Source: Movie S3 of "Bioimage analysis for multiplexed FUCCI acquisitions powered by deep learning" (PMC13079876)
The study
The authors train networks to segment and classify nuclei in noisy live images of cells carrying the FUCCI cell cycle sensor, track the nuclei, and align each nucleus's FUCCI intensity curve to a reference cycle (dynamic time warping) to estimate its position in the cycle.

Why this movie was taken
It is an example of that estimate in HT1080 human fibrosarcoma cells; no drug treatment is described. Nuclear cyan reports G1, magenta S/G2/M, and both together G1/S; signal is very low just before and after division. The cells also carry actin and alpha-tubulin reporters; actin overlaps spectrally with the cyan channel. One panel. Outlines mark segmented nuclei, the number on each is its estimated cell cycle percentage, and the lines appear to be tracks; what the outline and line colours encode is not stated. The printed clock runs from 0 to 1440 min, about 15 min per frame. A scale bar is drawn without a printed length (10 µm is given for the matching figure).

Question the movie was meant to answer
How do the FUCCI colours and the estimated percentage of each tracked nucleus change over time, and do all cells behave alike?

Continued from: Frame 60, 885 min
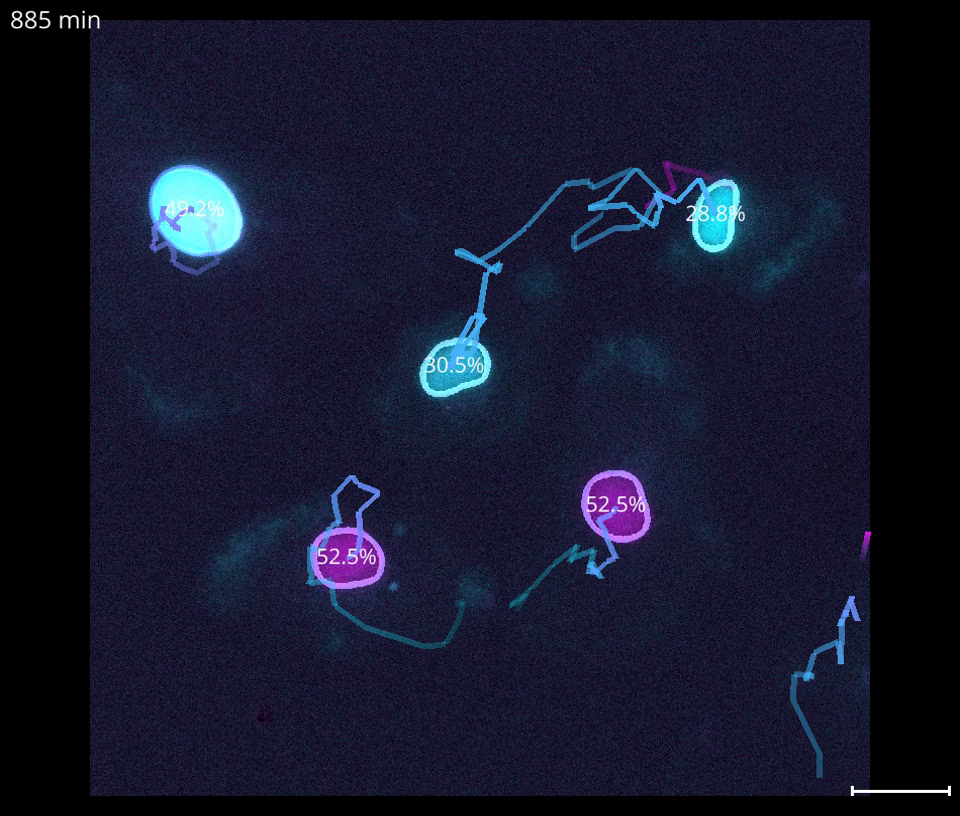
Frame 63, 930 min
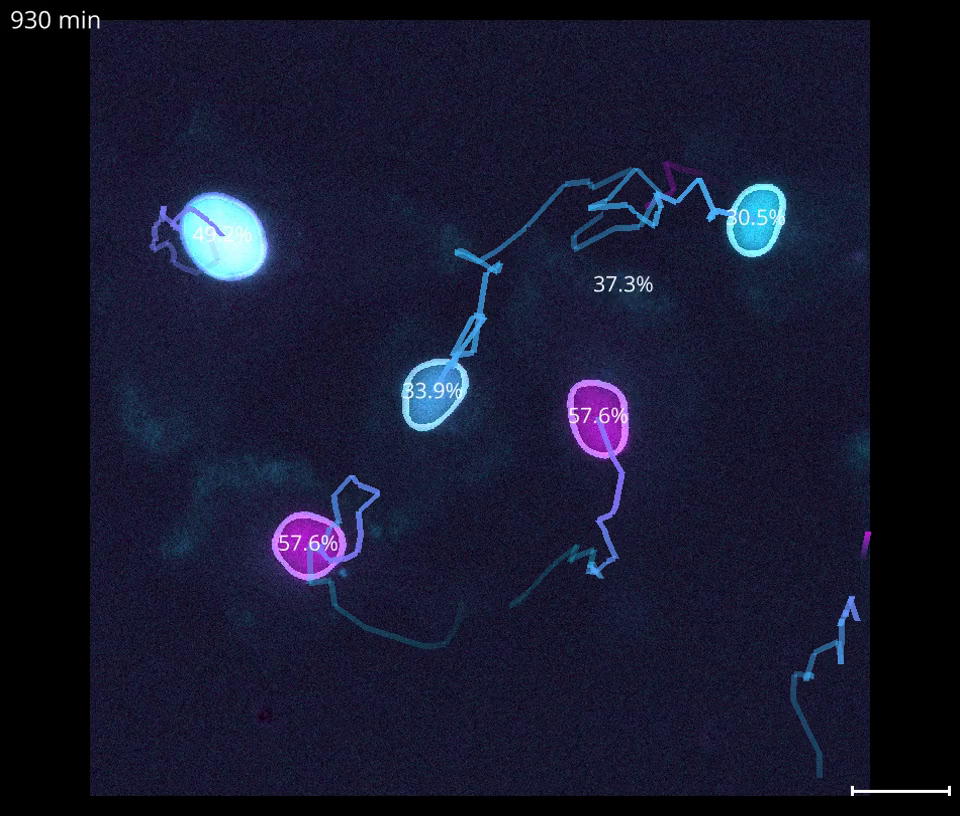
The second sisters begin G1/S. The inner one takes on a mixed signal as its Cdt1-based G1 reporter weakens and the S/G2/M reporter, first visible about 885 min, becomes clear by 930 min. That is roughly 6 h after its mother lost her reporter, and it fits APC/C shutting off. Its sister remains mainly G1-positive, though by 930 min it too shows a first trace of S/G2/M signal. The lag of roughly 45 min is longer than the 15 min or so in the first pair, but the two remain loosely coupled. The outer nucleus rounds out again and looks slightly duller, which supports compression having concentrated its reporter.

The long-bright cell turns visibly paler from 915 min. Its S/G2/M reporter has been building for about 4 h; what changes now is that the G1 signal starts to drop below its display ceiling, so Cdt1-fragment loss becomes visible. It is therefore moving through G1/S rather than arrested, though its estimate stays at 49.2%.

The first sisters remain S/G2/M-positive, each gaining about 1.7% per frame to 57.6%. One migrates steadily toward a faint patch, probably its actin-rich front. The unoutlined 35.6-37.3% label there is probably a false detection.

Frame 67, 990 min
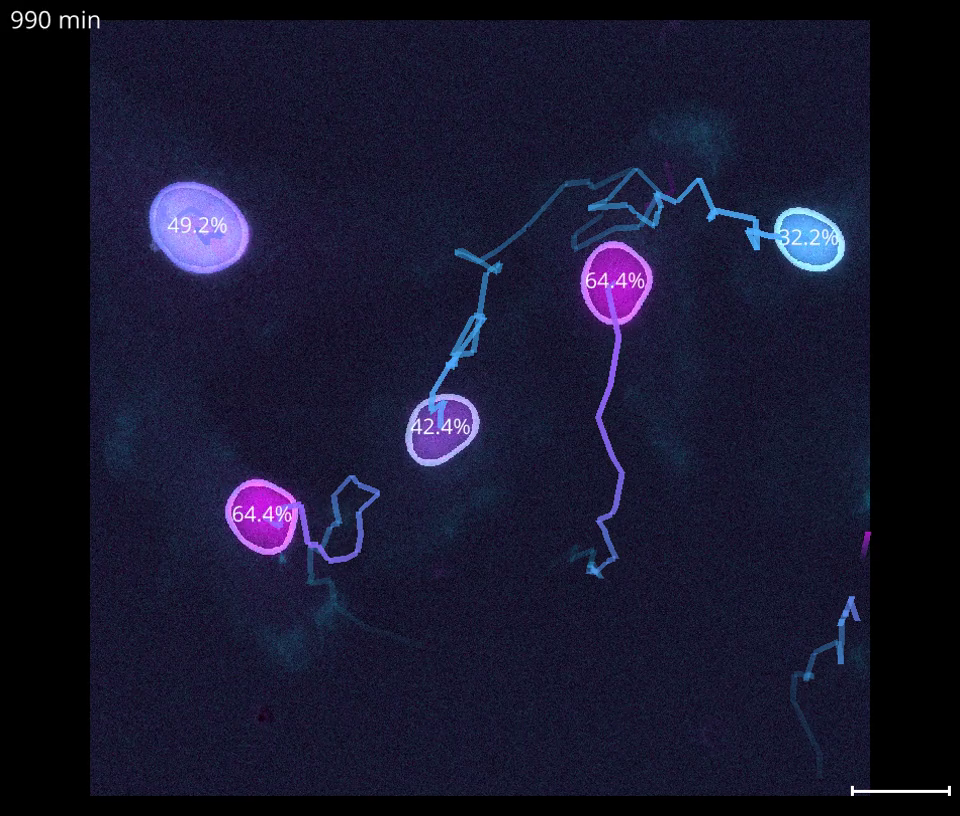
The delayed cell, over 16 h in view, is now visibly losing its Cdt1-based G1 signal. It is still very bright at 945 min, then falls in each frame until by 990 min its nucleus carries a balanced mix with the S/G2/M reporter. Because that reporter had been rising for about 5 h, this cell's G1 without S/G2/M signal lasted at least 11.5 h, followed by a long double-positive period. In other cells, APC/C-CDH1 inactivation precedes S phase and marks commitment (PMC7576148), so the cell may have committed hours before its hue changed. A large Cdt1-fragment load could also take longer to clear, and saturation hides when clearance began. The estimate again misses the change, staying at 49.2%.

The second sisters enter G1/S in sequence. The inner one's S/G2/M reporter overtakes its fading G1 signal, at 42.4%; the outer one gains S/G2/M signal clearly by about 945 min, at 32.2%. It trails by only about 30 min in S/G2/M level, but started with more G1 signal and so looks further behind.

The first sisters accumulate more S/G2/M reporter and reach 64.4% together, although one migrates almost two nuclear lengths behind a shifting, probably actin-rich front and the other moves less.

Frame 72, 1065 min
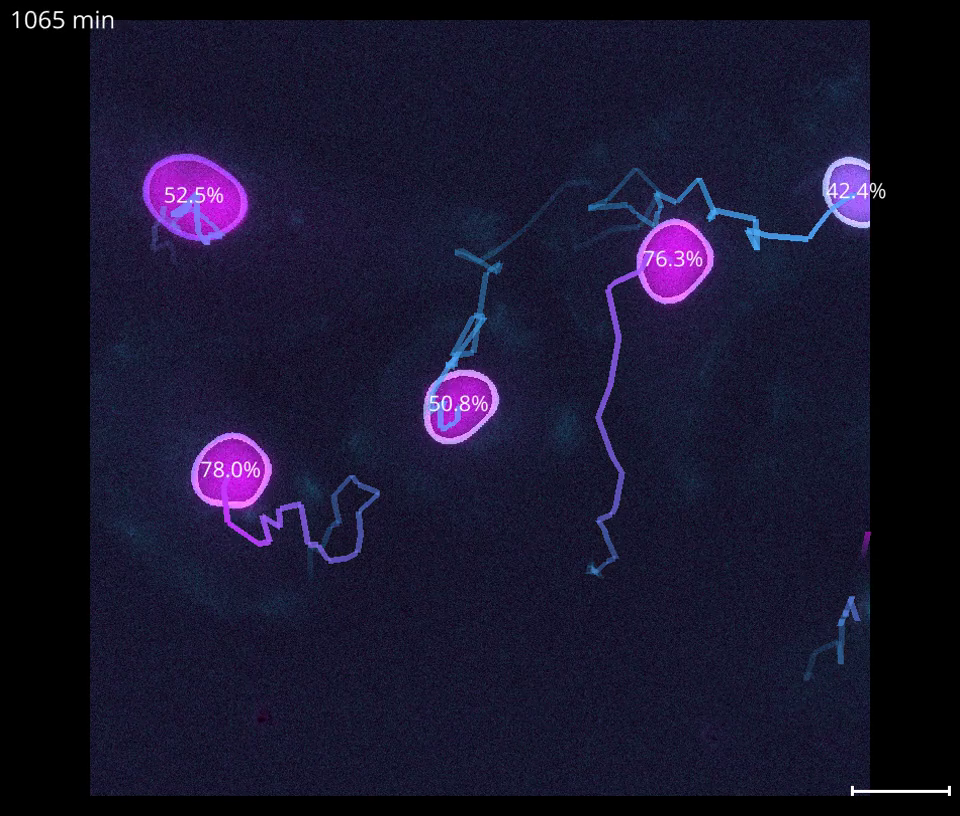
The long-delayed cell has now completed G1/S. Its remaining Cdt1-based signal drains in each frame until, by about 1050 min, only the S/G2/M reporter remains prominent, as expected if SCF-Skp2 is clearing the Cdt1 fragment while replication proceeds. From a balanced mix to this state takes about an hour, but the whole overlap, counted from the first S/G2/M signal, lasted nearly 6 h, against about 4 h in the edge cell and 1.5 h in the first sisters. The cells with more G1 signal overlap longer, which suggests that a larger Cdt1-fragment load takes longer to clear. The estimate creeps only from 49.2% to 52.5%. The nucleus briefly narrows and brightens at 1005 min, probably because compression concentrates the reporters.

The inner second sister also finishes the switch by about 1020-1035 min, and its estimate catches up to 50.8%. The outer sister passes a balanced mix at about 1035 min while migrating partly out of view. Its S/G2/M reporter still trails its sister's by only about 30 min; its hue lags 60-75 min because it carried more G1 signal into the switch.

The first sisters accumulate more S/G2/M reporter, but their estimates jump 5-7% at different times (1020 and 1050 min), ending at 78.0% and 76.3%. Neither shows signs of mitosis.

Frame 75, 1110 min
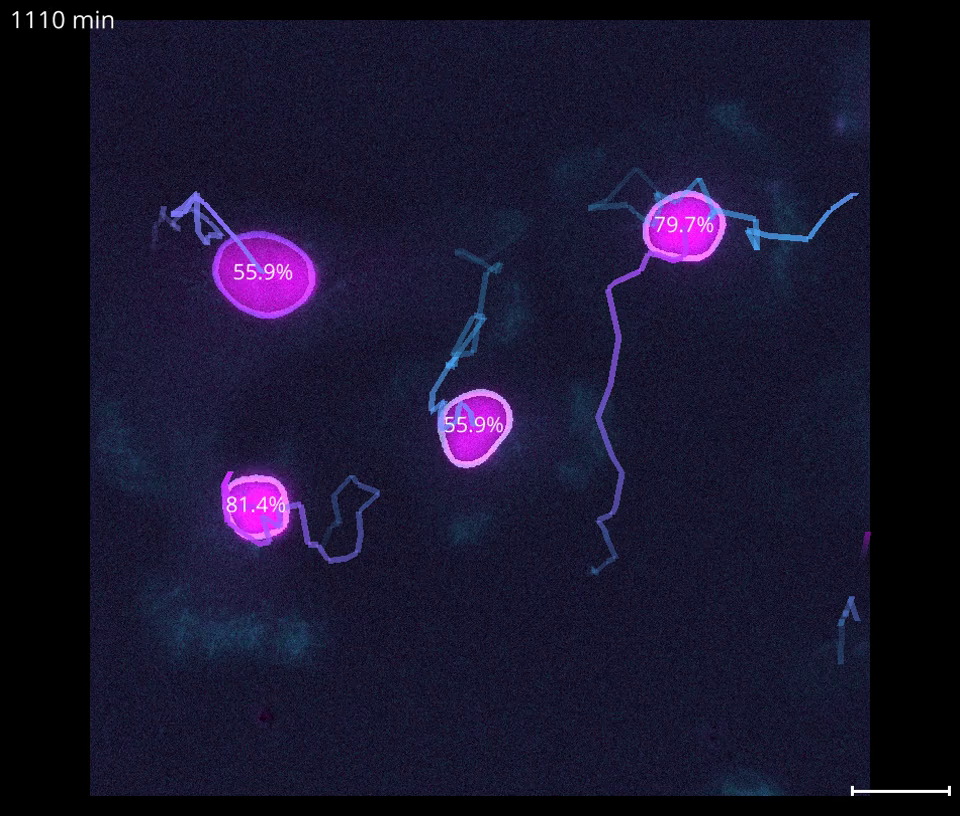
All four cells still in view now carry only the S/G2/M reporter, so they are probably in S phase or G2, with APC/C off. The delayed cell and the inner second sister both reach 55.9%. The delayed cell began gaining S/G2/M reporter about 3 h earlier, but the two cleared their G1 signal at nearly the same time, 1030-1060 min. The estimate therefore seems to follow Cdt1-fragment clearance more than the first geminin fragment. The delayed cell also starts migrating, covering about three-quarters of a nuclear length after 1080 min.

The first sisters reach 81.4% and 79.7%. One nucleus contracts by roughly 15% in area and brightens, but its sister brightens as much without contracting, so geminin-fragment accumulation probably explains most of the change. A probable actin-rich front strengthens ahead of the contracting nucleus as it moves that way. Its reporter stays inside a sharp nuclear boundary, so mitosis has not visibly begun.

The outer second sister leaves view by 1095 min. At 1080 min its visible part was already dominated by S/G2/M signal, so it too had nearly completed G1/S.

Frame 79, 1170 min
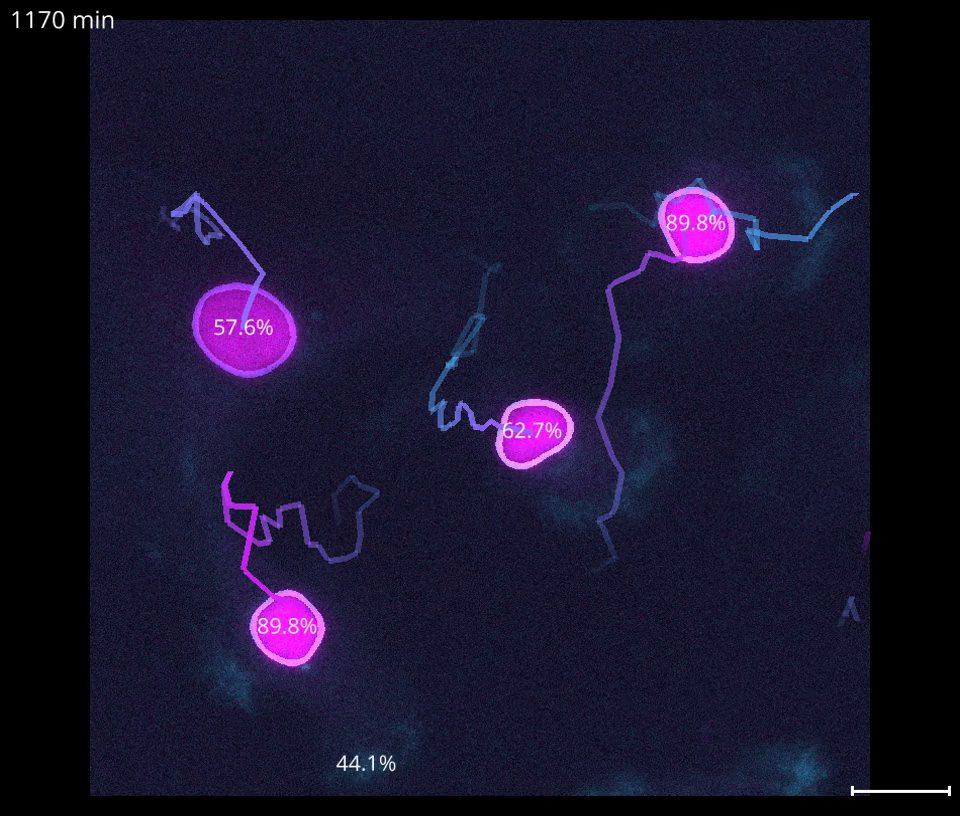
The first sisters, now 11.5 h after their mother divided, approach late S/G2 with the geminin reporter strong and APC/C presumably still off. Both reach 89.8%, one after a 5% jump at 1125 min, the other by holding at 79.7% and then jumping about 8%, so this is probably alignment catching up rather than a burst of progress. Neither has spilled reporter into its cytoplasm. The contracted nucleus widens again while staying bright, which argues that its shrinkage was a reversible shape change rather than early mitosis.

That cell also shows steering: it moves toward its probable actin-rich front, then turns after the front swings to its side. The inner second sister likewise crawls most of a nuclear length as a broad arc forms ahead.

Its reporter brightens as it rises 1.7% per frame to 62.7%, while the delayed cell's nucleus stays dimmer, at 57.6%. The delayed nucleus is about 70% larger in area, however, and its reporter summed over the nucleus is higher, so dimness here does not show that it holds less geminin fragment.

The new 44.1% label lies over faint, probable actin signal and is probably a false detection.

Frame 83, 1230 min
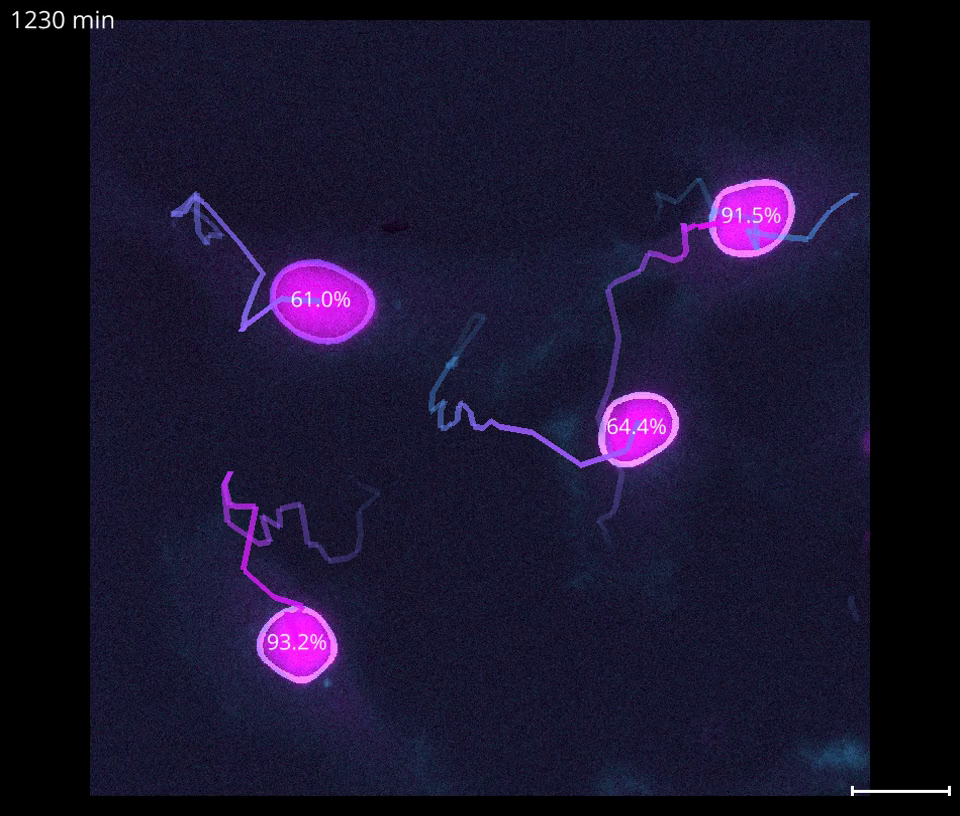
The first sisters are probably in G2, 12.5 h after they separated, with the geminin fragment still strong and APC/C presumably off. One reaches 93.2% by 1215 min, where both mothers also read before mitosis; the other stays at 91.5%. Both nuclei keep sharp boundaries with no spilled reporter, so the envelopes appear intact, and 93.2% alone cannot time division. The second sister crawls to the side where its probable actin-rich front lay, and its nucleus broadens, again suggesting reversible reshaping.

The inner second sister lunges most of a nuclear length toward its broad arc by 1185 min, then turns and slows as that arc fades. This fits actin-driven protrusion setting its movement. Its estimate stalls at 64.4%.

The delayed cell's S/G2/M signal brightens as it reaches 61.0%, and after 1200 min it migrates most of a nuclear length. Its nucleus shrinks by about 9% in area while the summed reporter rises only about 4%, so most of this brightening comes from narrowing rather than new geminin fragment.

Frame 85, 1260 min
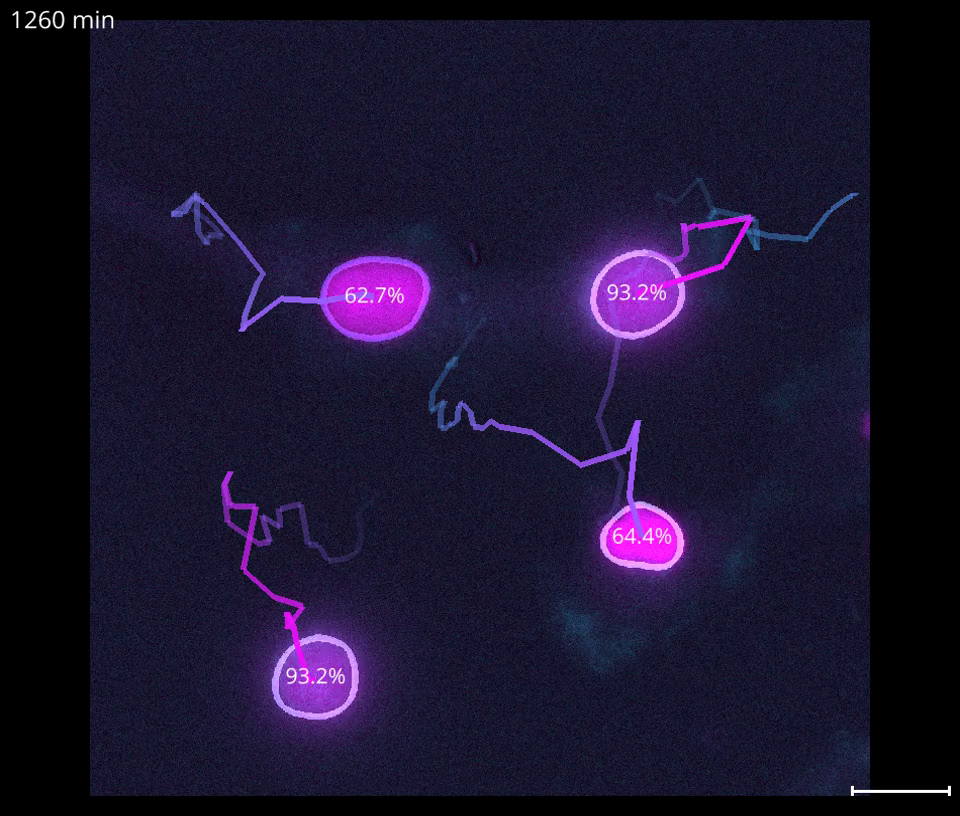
The first sisters enter mitosis together, about 13 h after their mother did, so they stay within roughly one frame of each other across the whole cycle. By 1245 min one has spilled its geminin-based reporter through a spread, pointed cell, so its nuclear envelope has probably broken down. The other is already dimmer, larger and nearly round, apparently slightly ahead although its estimate is lower (91.5% against 93.2%). By 1260 min both are round, with diffuse S/G2/M reporter and no paired daughters. The dimming probably reflects dilution into the cytoplasm; the retained signal suggests APC/C has not yet removed the fragment. The one that rounded first shifts about one nuclear length, perhaps pulled by remaining adhesions as it rounds.

The inner second sister turns and moves more than one nuclear length toward a strengthening, probably actin-rich arc, its nucleus flattened on that side, yet stays at 64.4%. The delayed cell keeps migrating, at 62.7%. Its intact nucleus narrows and brightens at 1245 min, then widens and dims by 1260 min with nearly constant summed reporter, good evidence that shape alone can change its brightness.

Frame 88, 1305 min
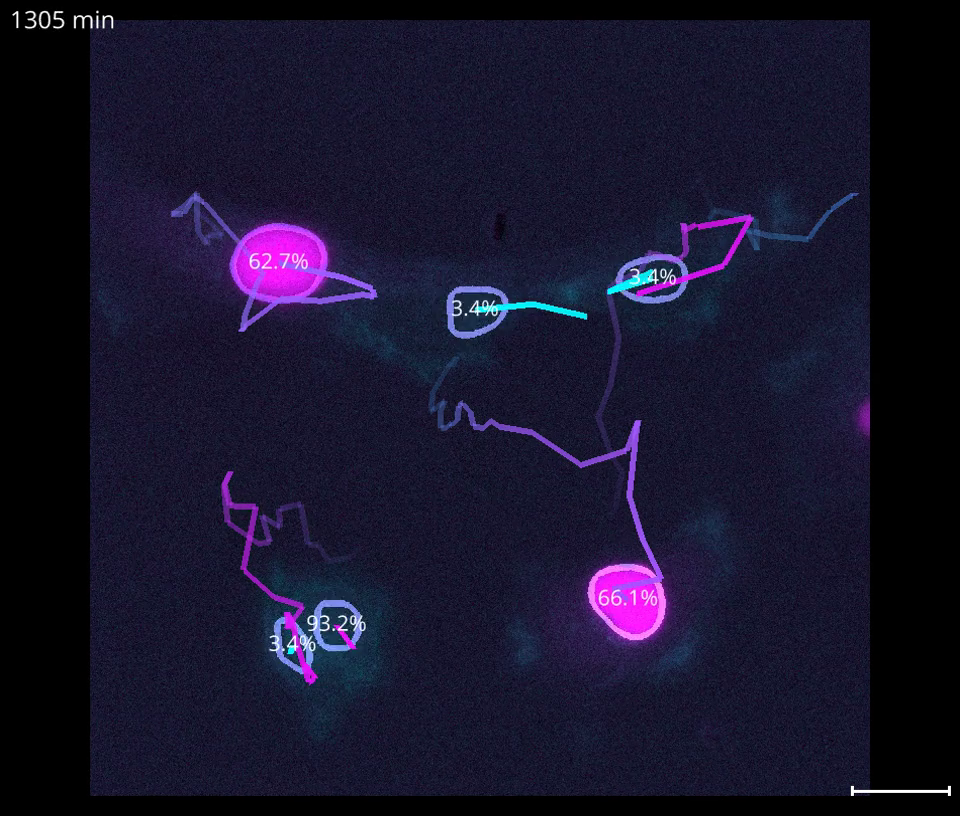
Both first sisters complete mitosis, closing a full generation about 13.5 h after their own separation. The upper cell loses its S/G2/M reporter between 1260 and 1275 min and already shows two daughters at 1275 min. The other is still a single round cell at 1275 min with about a third of its signal left; by 1290 min that is gone and two touching daughters have formed. This cell dims without enlarging, so dilution cannot explain it; APC/C destroying the geminin fragment around anaphase fits best, and here the destruction is caught partway. The pair thus stays within about one frame, with the upper cell slightly ahead.

The upper daughters' outlines shrink to compact, dark nuclei by 1290 min, then move rapidly apart by 1305 min, with faint, probably actin-rich patches around them. The other daughters remain close together. Three daughters read 3.4%; the fourth's 93.2% probably repeats the inherited-track error.

The delayed cell reverses away as an upper daughter approaches, perhaps contact repulsion. Its nucleus brightens as it narrows, with no change in summed reporter, while its estimate stays at 62.7%. The inner second sister turns toward its probable actin arc, reaching only 66.1%; neither shows signs of mitosis.

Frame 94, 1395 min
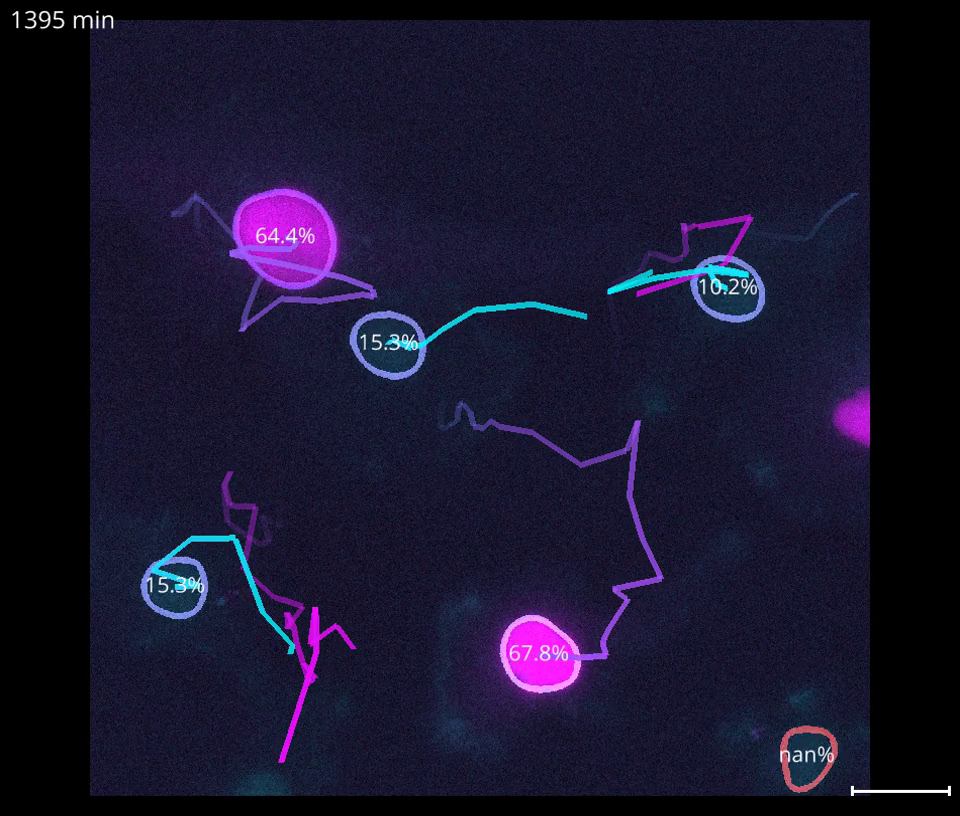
The new daughters are settling into early G1 about two hours after their mothers lost the S/G2/M reporter. The three still in view have respread, and their nuclei have re-expanded from compact shapes to larger ovals. The upper pair now carry a very faint, even fill, perhaps the first Cdt1 fragment, but it is close to background. APC/C presumably stays on, since no geminin signal returns. One upper daughter reads 15.3%, matching its lower cousin, while its own sister stalls at 10.2%; they look alike, so alignment probably explains the gap. The lower pair crawl apart quickly: one exits by 1380 min, the other turns, doubles back and slows.

The delayed cell's nucleus widens by about 15% between 1380 and 1395 min and dims, yet keeps a sharp boundary and its summed reporter, so it is flattening rather than entering mitosis. The inner second sister holds at 67.8%, still bright, and moves toward a probable actin arc.

A dark newcomer reads "nan%", probably because its track is too short to align. A strongly S/G2/M-positive nucleus also shows at the edge; its identity is unknown.

